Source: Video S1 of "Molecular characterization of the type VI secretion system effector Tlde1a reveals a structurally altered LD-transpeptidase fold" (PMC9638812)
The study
Bacteria use type VI secretion systems to deliver effector proteins into neighbouring cells. Tlde1a is an enzyme that modifies peptidoglycan, the cell wall layer in the periplasm. The authors study its structure, make single-residue variants, and express each one in E. coli to compare growth and cell shape.

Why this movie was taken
It is the wild-type member of a set of ten, the others showing point-mutant variants. E. coli carry plasmid pBRA SP-Tlde1a WT, in which a pelB signal peptide sends the protein to the periplasm. Cells were pre-grown with glucose (repressing), then spotted on an LB-agarose pad with 0.2% L-arabinose (inducing) and streptomycin at 30 °C. Single greyscale panel, 63× phase objective; no fluorescent marker is mentioned. Images every 15 min for 17 h; the printed clock is hours:minutes, 00:00 to 17:00. Scale bar 5 µm.

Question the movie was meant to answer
How do growth, division, size and shape of E. coli cells behave over time while wild-type Tlde1a is expressed in the periplasm?

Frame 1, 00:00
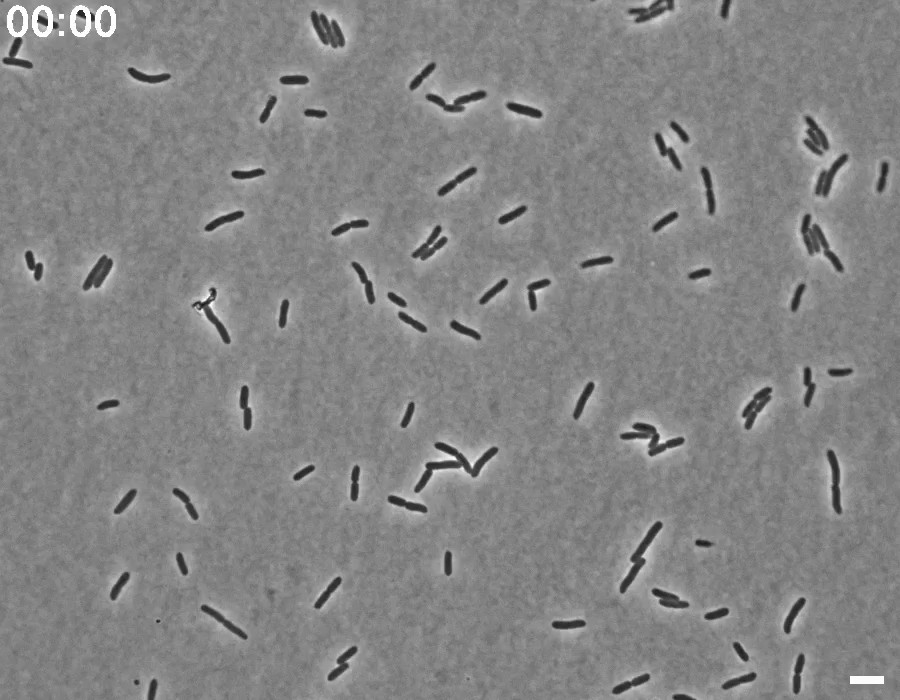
These E. coli are growing rods, each held in shape by a peptidoglycan mesh that resists turgor. In normal growth, the MreB-guided machinery inserts new glycan strands along the side wall, while FtsZ directs septum building at midcell. New strands are tied in mostly by D,D-transpeptidases, which need a pentapeptide donor and can use a tri-, tetra- or pentapeptide stem as acceptor (PMC9249393). Earlier biochemical work showed that Tlde1a trims tetrapeptides to tripeptides (L,D-carboxypeptidase activity) and swaps their terminal D-Ala for other D-amino acids. Here arabinose induces the enzyme and the pelB signal sends it to the periplasm, so the movie tests whether the cells can keep elongating, dividing and holding their shape while it acts on their own wall.

At time zero, the wall still looks sound. Nearly all cells are uniformly phase-dark, so their cytoplasm is dense and retained, and they are straight or gently curved rods, about 1.3 µm wide and mostly about 3.5–7 µm long, counting a constricted pair as one. Many are constricted at midcell or lie as end-to-end or side-by-side sisters, the sign of recent, active division under glucose repression. A few longer cells probably await separation. One rod has irregular, refractile material at one end, possibly a damaged cell or attached debris; with induction only beginning, it probably does not reflect the toxin.

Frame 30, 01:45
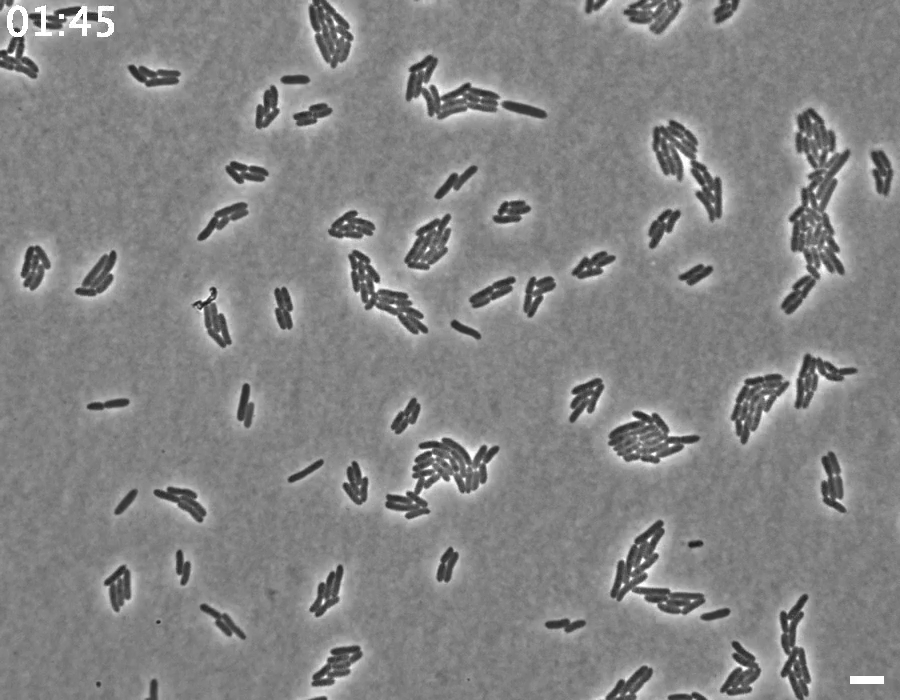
Most cells are still completing normal cycles of elongation and septation, so Tlde1a has not yet visibly compromised the wall. Many single or constricting rods have become groups of about four, and larger clusters have expanded into packed microcolonies. After separating, daughters often slide alongside one another as their growing ends push, producing staggered arrays. They remain straight and even in width, with no clear filamentation, swelling or lysis. Microcolonies of the C131A variant, which lacks the presumed catalytic cysteine, expand at a similar, slightly lower rate over this time.

Probably too little damage has built up yet. In other work, 0.2% arabinose switches its promoter on within minutes (PMC3935871), although the glucose pre-culture may delay that here; the protein must then be exported and its edits must spread through a wall that is still being renewed.

Growth is uneven. A few rods barely elongate and do not divide, and in a few small groups one or more daughters turn greyer and stop lengthening beside dark, growing sisters. C131A cells show both behaviours, so a slow exit from pre-culture, plasmid loss under streptomycin or prior damage is likelier than early toxicity. The rod with refractile material has divided into several normal cells, so that material was probably attached debris.

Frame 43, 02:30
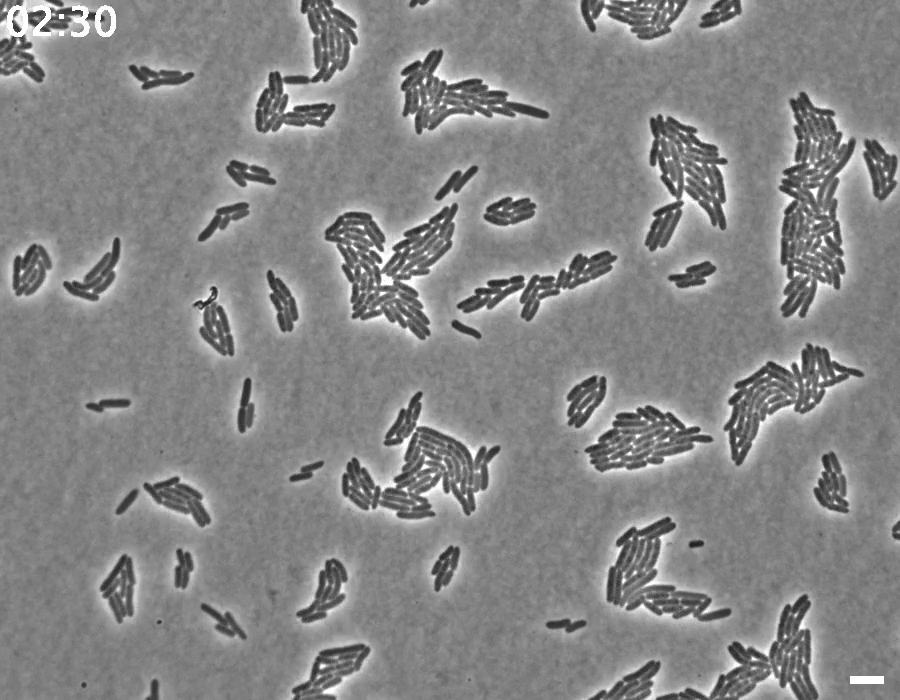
Most lineages are still elongating and dividing, so side-wall synthesis and septation continue in the presence of inducer. The larger microcolonies gain cells and several neighbours merge. One isolated long rod splits at midcell, and its daughters slide out of line. Within dense groups, files of cells bend into arcs, probably because growing cells push against their neighbours and the pad; these cells remain even in width, so this is not evidence of wall failure. Their paler interiors are probably a phase-contrast effect of crowding rather than lost cytoplasm.

The growth differences are widening. Besides the non-dividing single rods, several groups of two to four cells barely enlarge, though they had divided earlier. A higher Tlde1a dose is not the obvious cause: static rods and slow pairs are at least as common among cells carrying the C131A variant, and at 0.2% arabinose E. coli elsewhere switch on almost together (PMC3935871). Streptomycin acting on plasmid-free cells, or damage carried over from pre-culture, fits better. I see no lysis, swelling or clear filamentation, and the fast-growing lineages still expand as quickly as before, so a toxin effect is not yet evident.

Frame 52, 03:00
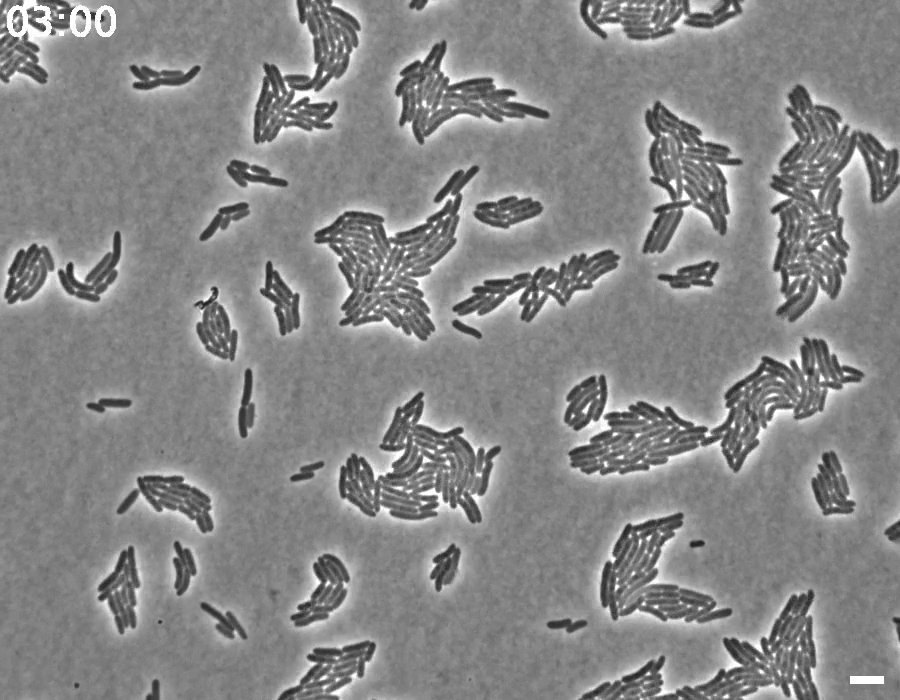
Most lineages are still enlarging, but more slowly than before. The larger microcolonies gain roughly a quarter to a third in area in 30 minutes, whereas the field as a whole gained about 40% in the half hour before. Colonies carrying the C131A variant keep the faster pace, gaining close to 40% over the same half hour at similar coverage, so nutrient depletion or crowding alone explains the slowing poorly. It is probably the first effect of Tlde1a on the population, with its editing of stem peptides starting to limit sound wall growth.

Elongating cells close the cleft in the central microcolony, and others extend across the gap to neighbouring colonies. Some edge cells in small groups grow longer and bow outward, probably because a pole or side is held by a sister; their width stays even, so this is not clear shape failure.

Several small groups I described as barely enlarging do lengthen, so they are slow rather than arrested. The isolated curved rod and several singles and pairs remain static yet phase-dark, with no visible lysis or swelling: growth has stopped without loss of the envelope.

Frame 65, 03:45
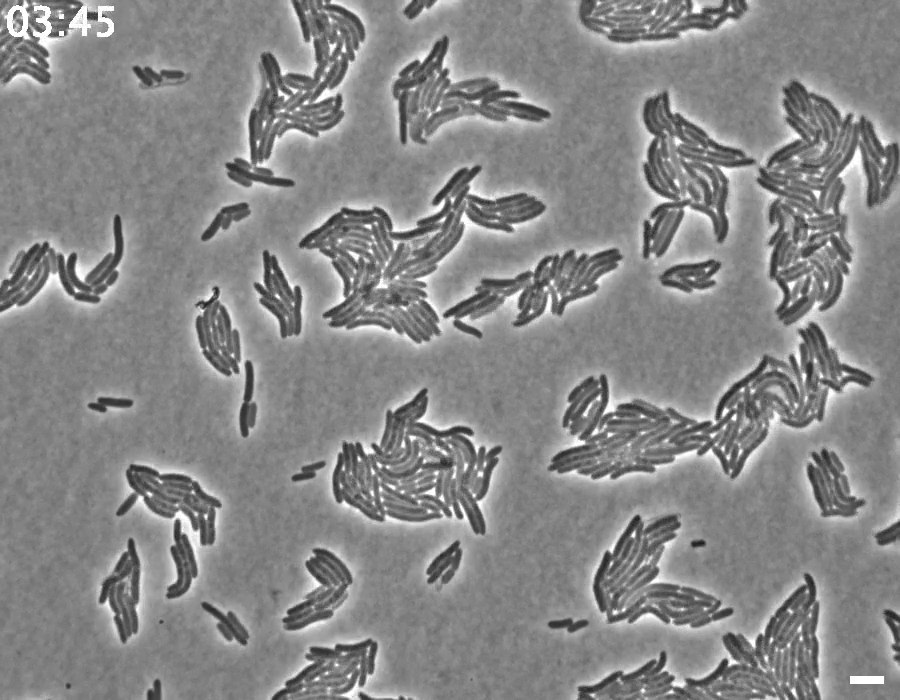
The population is crossing from slowed growth to wall failure: the first cells are lysing. In a small group near the clock, one long, dark rod is intact at 03:00 but a pale outline beside intact sisters by 03:15, so it has lost its dense cytoplasm while some envelope remains. In another small group low in the field, a cell fades to a faint remnant over the same 15 minutes. By 03:45, pale, blurred cells and smeared material also appear inside several large colonies. Some of the dark patches there could be overlapping cells. An occasional C131A cell also fades by this time, so it is the spread of lysis through growing colonies that points to the toxin.

Tlde1a's tetrapeptide trimming and D-amino acid exchange probably leave fewer sound cross-links in growing walls, which then yield to turgor; which edited stem matters cannot be told here, since E. coli can also cross-link to tripeptides (PMC9249393). Colonies gain only 13–16% in area over these 45 minutes, against 32–50% for C131A. Many survivors look longer and wavier with few clear constrictions, suggesting that septation is lagging behind elongation, though crowding also bends them. The non-growing singles stay dark and intact, consistent with damage requiring active wall growth, or with low expression in those cells.

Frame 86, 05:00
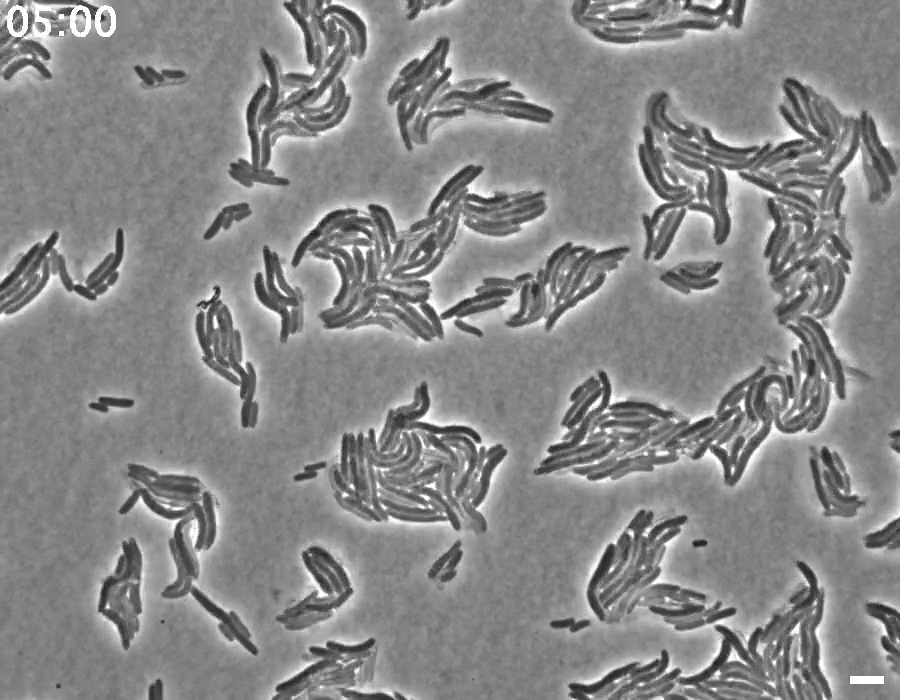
Lysis is now spreading through the growing lineages, while the survivors keep elongating with little visible division. Cells lose their dense cytoplasm one by one, leaving pale ghosts among dark sisters. A rod projecting from the edge of a right-hand colony is still dark at 04:30, pale by 04:45 and a faint streak by 05:00. Because exposed edge cells and small groups lyse as well as crowded interiors, and C131A colonies keep spreading intact over much of their field, nutrient depletion alone is an unlikely cause.

Survivors are becoming long, curved and in places visibly thicker, with few clear constrictions. Colony outlines spread by only about 6% between 03:45 and 05:00 and have nearly stopped by the end, yet single survivors still lengthen enough to close gaps between neighbouring groups. Septation probably fails before side-wall growth, and the widening suggests that a poorly cross-linked wall is yielding to turgor. Whether Tlde1a impairs the septal machinery directly or through general wall stress cannot be told here.

Most non-growing singles and pairs remain dark and unchanged, again linking lysis to active growth, or to higher expression. In other work, a different wall-cutting type VI effector likewise stopped E. coli growth only when the cells were actively growing (PMC7811202).

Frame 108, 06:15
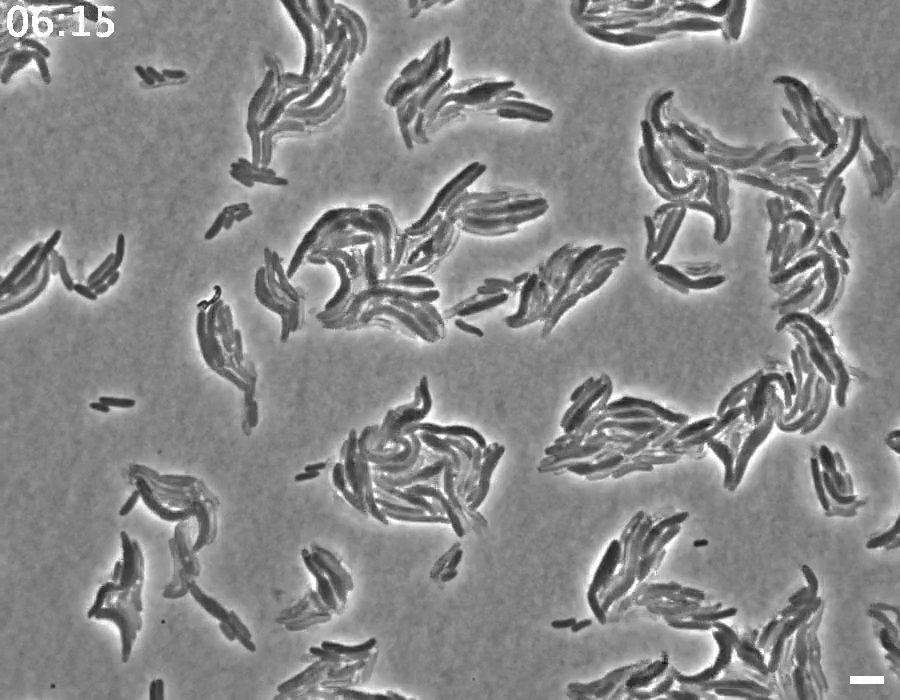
Lysis is now outpacing growth in the actively growing lineages. In the small group beneath the upper-right colony, the upper cells lose their dense contents by about 05:30 and remain as pale outlines. Below them, a bent pair or filament stays dark, thickens and lengthens until, by about 06:00, one end meets the neighbouring group, while the lowest cell is greyer and no longer grows. Sisters sharing the same patch of agar therefore meet different fates, probably because they differ in Tlde1a level or wall damage. Most colonies no longer expand, because ghosts replace live cells within them.

Many survivors are now plainly thicker, and a small lower-left group has become swollen and irregular, with few visible constrictions. This strengthens the case that rod-shape control, as well as division, is failing: under-cross-linked side walls probably stretch under turgor. Many ghosts still keep a rod-like outline, suggesting local rupture of a weakened sacculus rather than its wholesale digestion.

The short, non-growing singles and pairs remain mostly dark and unchanged, so they still look protected by inactivity or low expression.

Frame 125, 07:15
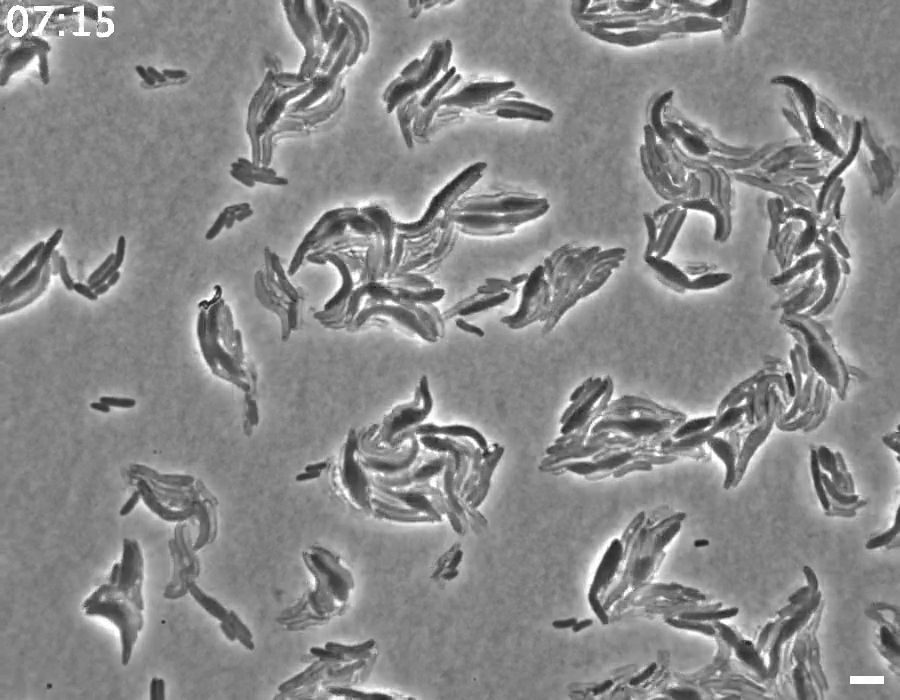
The surviving cells are now swelling more than lengthening, so the side wall is giving way even where it has not yet burst. In several colonies, dark filaments have bulged along the middle while their ends stay narrow, making spindles. At the left edge of the central lower colony, the outer cells are lost between 06:30 and 06:45, and the cell behind them at once stands out as a broad, dark spindle, about 3 µm across against 1.3 µm for the starting rods. Below the right-hand colony, an outer cell likewise pales by 06:45 as its inner neighbour thickens. Dying neighbours may have been bracing these weak walls, although overlap could have hidden part of the earlier width. In other work, the pole caps of E. coli make no new wall while the cylinder does (PMC8042023). Tlde1a's changes therefore probably accumulate in the side wall, which stretches under turgor; blocked septation may add to midcell bulging.

Lysis remains abrupt by comparison. A thick curved cell low in the field is dark at 06:30 but pale by 06:45, and a swollen cell along the top of the right-centre colony pales around 07:00. Swelling can therefore precede rupture, though thin cells lysed earlier too.

Colony outlines barely expand, and the short non-growing cells remain intact.

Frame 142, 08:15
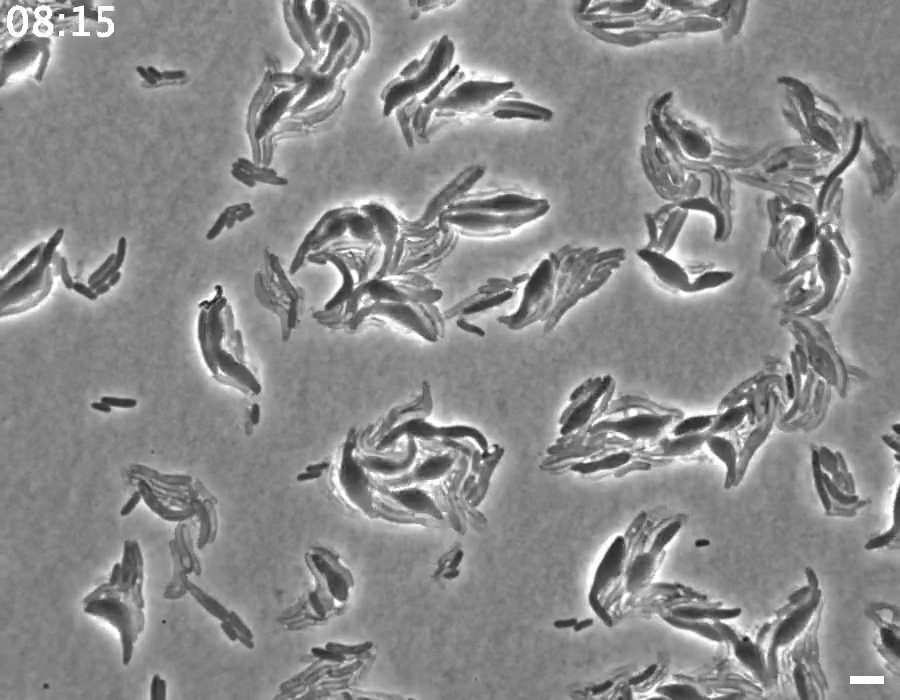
The survivors are continuing along the same two paths, with slow widening that in some cells ends in sudden rupture. Inside the central lower colony, several dark cells round out over the hour into lemon shapes with narrow tips, as do cells in the right-hand colonies, reaching roughly two to three times the width of unswollen rods. Widening probably feeds on itself: circumferential wall stress rises with radius at a given turgor, so a poorly cross-linked side wall carries more load as it stretches.

Lysis remains staggered. The thick arm atop the central lower colony pales by 07:30, the large spindle below the right-hand colony by about 07:45, and the arm projecting from the central colony only between 08:00 and 08:15. All leave outlines close to their former shape, so contents escape without the whole sacculus dissolving.

I see no clear new division, and colony borders barely move. Cells still enlarge, so biosynthesis persists in survivors, while the short non-growing cells stay intact.

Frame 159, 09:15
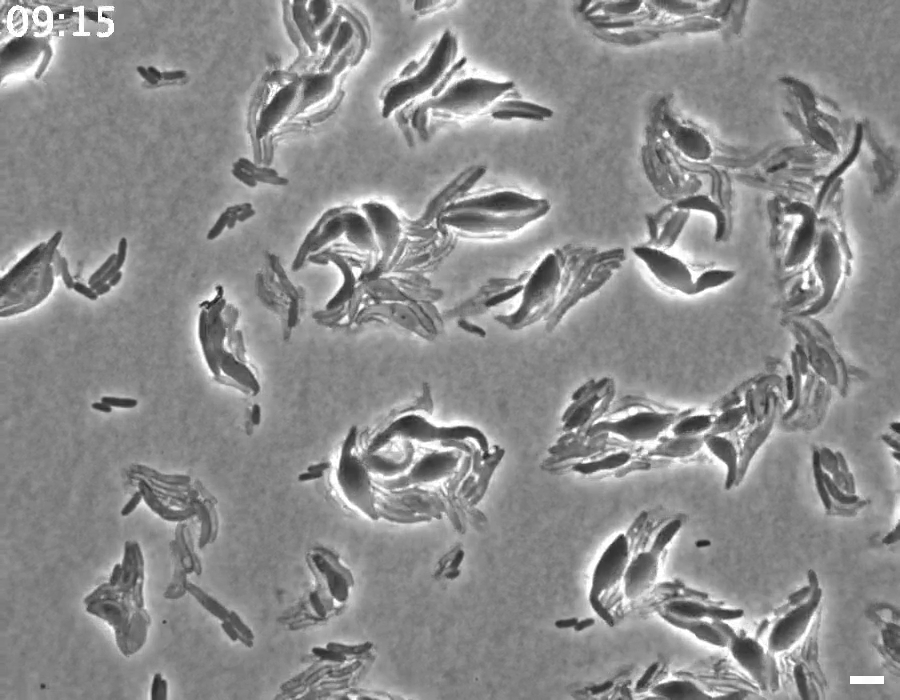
Rupture is now claiming the swollen cells themselves, while the remaining ones keep widening without visible division. In the central lower colony, the lowest lemon-shaped cell loses most of its dense contents by 08:30. Two thick neighbours at the lower right of the central colony pale by 08:45, and the large spindle at the far left edge of the field by about 09:00. These ghosts stay broad, so the stretched sacculus does not spring back to rod width on this timescale. Dark specks remain in one ghost, perhaps aggregated cytoplasm.

The triangular swollen cell in the lower-left group fails differently. From 08:45 a smooth, grey lobe swells out from its lower end, and by 09:00 the lobe is large and rounded while the rest of the cell has paled. It is probably cytoplasm still held by membrane, pushed through a local breach in the wall.

Surviving spindles, including those below the upper-right colony and in the lower-right colony, broaden further, in places to 3–4 µm, while their tips stay narrow, consistent with yielding of the side wall between inert poles. Some of the largest look greyer but still have bright borders; this could mean cytoplasm diluted by swelling, or a phase artefact of wide cells, and not necessarily lysis.

The short non-growing cells mostly remain unchanged, though the isolated curved rod is now greyer and uneven inside.

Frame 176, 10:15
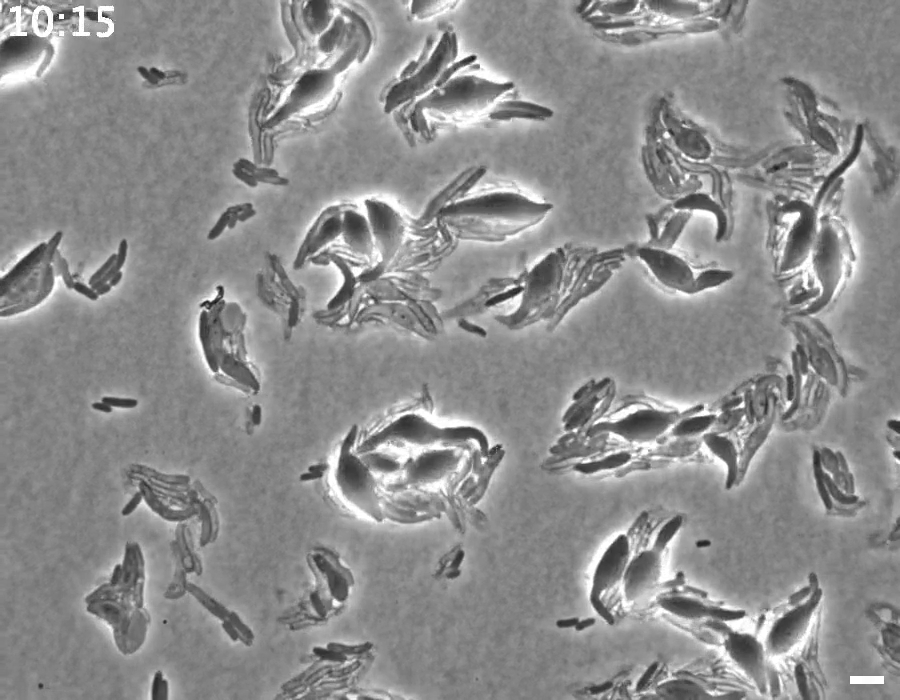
The swollen survivors keep bursting one at a time while the rest still widen, so their numbers fall without visible division. Of the two parallel spindles on the central colony's right arm, the lower pales by 09:30 while its neighbour stays dark and thickens. The lower-left spindle in the upper-left colony also lyses by 09:30, and the adjacent cell then spreads into the vacated space. Lysis therefore probably removes mechanical confinement, letting a weak side wall stretch further under turgor. The spindle right of the central colony holds until 10:00, then is grey with a blurred edge by 10:15. Below the upper-right colony, the broad spindle greys more gradually, from 09:45 to 10:15, while the cell joined to its end stays dark, so the two no longer share a cytoplasm.

Beside the debris-bearing cell, a smooth, rounded grey body that is just visible at 09:15 enlarges by 10:00 and persists, while a thick cell next to it pales by about 09:30. It may be membrane-bound cytoplasm bulging through a local wall breach, perhaps from that cell.

Most non-growing cells remain dark, but in the small group near the clock a short cell that had not grown for over six hours becomes a pale outline between 09:45 and 10:00. Lack of growth therefore delays lysis and does not prevent it.

